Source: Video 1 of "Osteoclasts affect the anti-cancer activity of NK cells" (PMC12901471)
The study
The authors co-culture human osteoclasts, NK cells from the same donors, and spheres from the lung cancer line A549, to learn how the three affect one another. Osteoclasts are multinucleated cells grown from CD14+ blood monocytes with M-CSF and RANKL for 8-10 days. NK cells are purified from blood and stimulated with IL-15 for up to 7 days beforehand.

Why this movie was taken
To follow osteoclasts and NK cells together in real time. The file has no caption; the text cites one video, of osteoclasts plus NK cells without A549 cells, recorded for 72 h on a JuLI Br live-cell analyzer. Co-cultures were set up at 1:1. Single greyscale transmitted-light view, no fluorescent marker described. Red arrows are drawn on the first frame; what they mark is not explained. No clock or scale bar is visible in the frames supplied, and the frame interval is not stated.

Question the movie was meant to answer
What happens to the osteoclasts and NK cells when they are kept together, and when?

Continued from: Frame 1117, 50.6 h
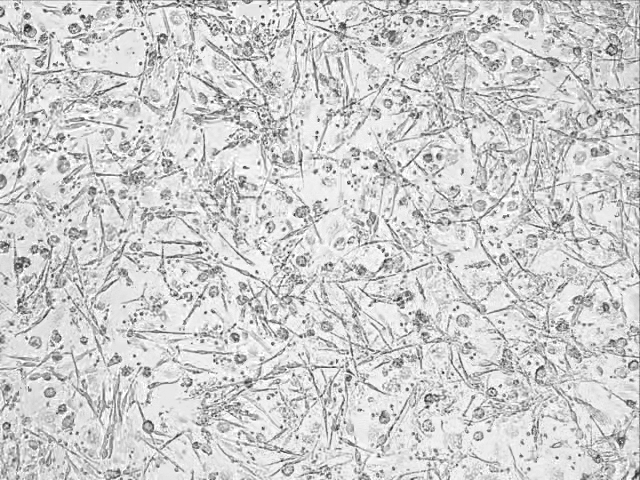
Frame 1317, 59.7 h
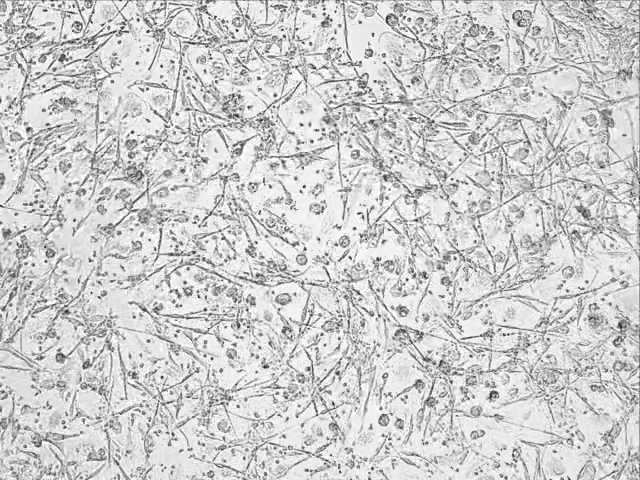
The culture has settled into a slow turnover: attached spindle cells keep crawling and re-sorting, while a few osteoclast-like cells persist among them. Above the centre a spread cell with a granular central group, probably nuclei, is present from about 50 h and is sharply rounded at 58.5 h, even with small round cells, probably NK cells, gathered just below it. In the upper right a smaller spread cell with a granular centre also holds its place throughout. The spindle cells lose their 50.6 h arrangement and reform as a crossing mesh, with a curved bundle below the centre by 59.7 h, so adhesion and motility remain intact.

Near the centre, two medium round cells stay in nearly the same places throughout, with small round cells scattered around them. The bright-edged pale area there fades by about 52.1 h, so a newly spreading cell is not supported. These cells may be quiescent macrophage-like precursors, spared because they lack strong activating ligands or because the NK cells are spent; the movie cannot separate these.

Up and left of the centre, a dark, ragged cluster present since about 55 h is darkest at 58.9–59.6 h and then loosens, fitting either local cell breakdown or transient clustering. Small cells show no clear expansion, and general lysis is still absent.

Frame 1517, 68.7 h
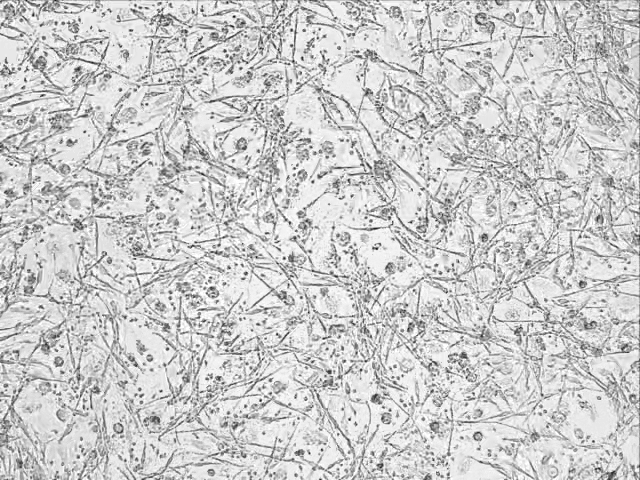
The culture keeps its slow turnover, and both the quiet round cells and a few osteoclast-like cells endure it. The two medium round cells near the centre stay in nearly the same places through this interval, although small round cells, probably NK cells, come and go beside them. A third round cell just above them shifts about, turns dark and thick-rimmed at 64.2–65.0 h, and is then hard to tell from its neighbours; migration, detachment or death would each fit. Survival of the other two, now over about 22 h, shows how little the small cells affect most neighbours.

Just up and left of the centre, spindle cells and small round cells, some probably NK cells, converge into a dense, radiating group by about 64 h and then loosen without leaving a knot. This supports transient clustering rather than cell collapse. A round cell beside it remains discrete to 68.7 h.

Above the centre, the spread cell with a granular centre is present throughout, and so is the smaller one in the upper right. Toward the lower right a broad oval cell emerges: a smooth area with a faint centre at about 64 h gains a nearly complete, sharp margin by 68.4 h. It has probably spread or fused late, and dark small cells resting on its centre at 67.1 h do not bring it down. Neither clear NK expansion nor general lysis is evident.

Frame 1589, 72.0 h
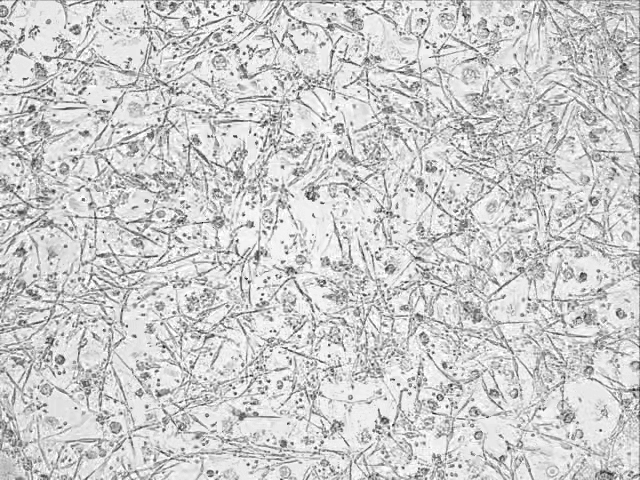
The co-culture ends in turnover, with osteoclast-like cells still present among motile spindle cells. Toward the lower right, the broad oval cell keeps a sharp, almost complete margin and a faint granular centre to about 72 h, while a dark cluster, perhaps small cells on a neighbour, builds just beside it from about 69.8 h. So clear a boundary favours a thin, spread osteoclast over bare dish. In the upper right, the small spread cell with a granular centre that has held its place for more than a day is still there, sometimes crossed by spindle cells.

Loss or thinning may continue alongside: the granular cell above the centre is distinct to 70.7 h, then becomes faint. Spindle cells there re-sort around a sparse gap, where a round cell looks dark and dense by 70.9 h without resolved lysis. Small round cells, probably NK cells, stay scattered without clear expansion.

Overall, the movie supports selective osteoclast loss that is heaviest in the first half day, with repeated sudden contraction and later break-up and, at one site, long prior contact by probable NK cells. It cannot prove NK killing.

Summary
Osteoclasts form by fusion of blood monocytes. In other work they make NK cells secrete cytokines and multiply, yet activated NK cells lyse them, and lyse them more than monocytes (PMC4652983). Here, a dense layer of mostly round precursors with scattered flat, granular osteoclast-like cells flattened by about 2 h. Thin, flat cells then failed one by one in the same way: contraction within minutes into a dark, granular body, then break-up about 1 to 5 h later. Contraction came at 2.0 h (lower left), 2.3 h (middle), 4.9 h (upper left), 8.2 h (right) and about 10.8 h (far left edge, where the body ballooned into a clear bubble at 12.4 h). The upper-left cell had small round cells, probably NK cells, along its edge for two hours beforehand. Meanwhile a large oval cell with grouped nuclei grew from about 3 h, survived among such cells, and contracted only at about 28.5 h. Another, clear from about 35 h, thinned and was lost by about 49 h without a dark ball. Spindle cells became the main attached population, and a few bounded osteoclast-like cells, old and new, were present at 72 h. Times assume evenly spaced frames.

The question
The movie answers this partly. Osteoclast-like cells are lost selectively, most of them in the first 12 h (2.0–2.4, 4.8–4.9, 8.0–8.2 and 10.7–12.4 h), more slowly later, and never completely. Contraction and delayed rupture mark this as cell death rather than cells merely being covered. Most spindle cells and many round cells remain attached. The clearest sequence, 2.7–4.9 h, places long probable NK contact before contraction; at the lower-left cell, small cells gathered mainly afterward. NK cells show no sign of expansion: a rough count of small dark bodies fell rather than rose, though it misses clustered cells and includes debris. Without an NK marker, a death dye or an osteoclast-only control, the movie cannot show that NK cells caused the loss.

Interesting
First, contraction takes minutes but break-up takes hours. The delay fits apoptosis ending in membrane failure because nothing clears the body; NK granzymes, loss of survival signals such as RANKL, or handling stress could each start it. The sequence is clear, its cause unknown. A caspase reporter, a membrane-permeability dye, perforin inhibition and an osteoclast-only well would separate these.

Second, the upper-left cell stayed flat for two hours with small cells along its edge, then failed within minutes. Damage from successive contacts may add up, as shown for cytotoxic T cells on tumour cells (PMC8410835). Confidence is low, from one unlabelled cell. Labelled NK cells with a calcium reporter in the target would test it.

Third, some osteoclast-like cells last far longer than others: the oval cell for about a day, and a small upper-right cell for more than a day, to the end. Large cells also appear late (from about 35 and 64 h). NK cells may become exhausted, targets may differ in ligands, or precursors may keep fusing. Confidence is moderate that these are cells, low on why they last. Nuclear labels, two-colour precursor mixing and adding fresh NK cells would separate these.

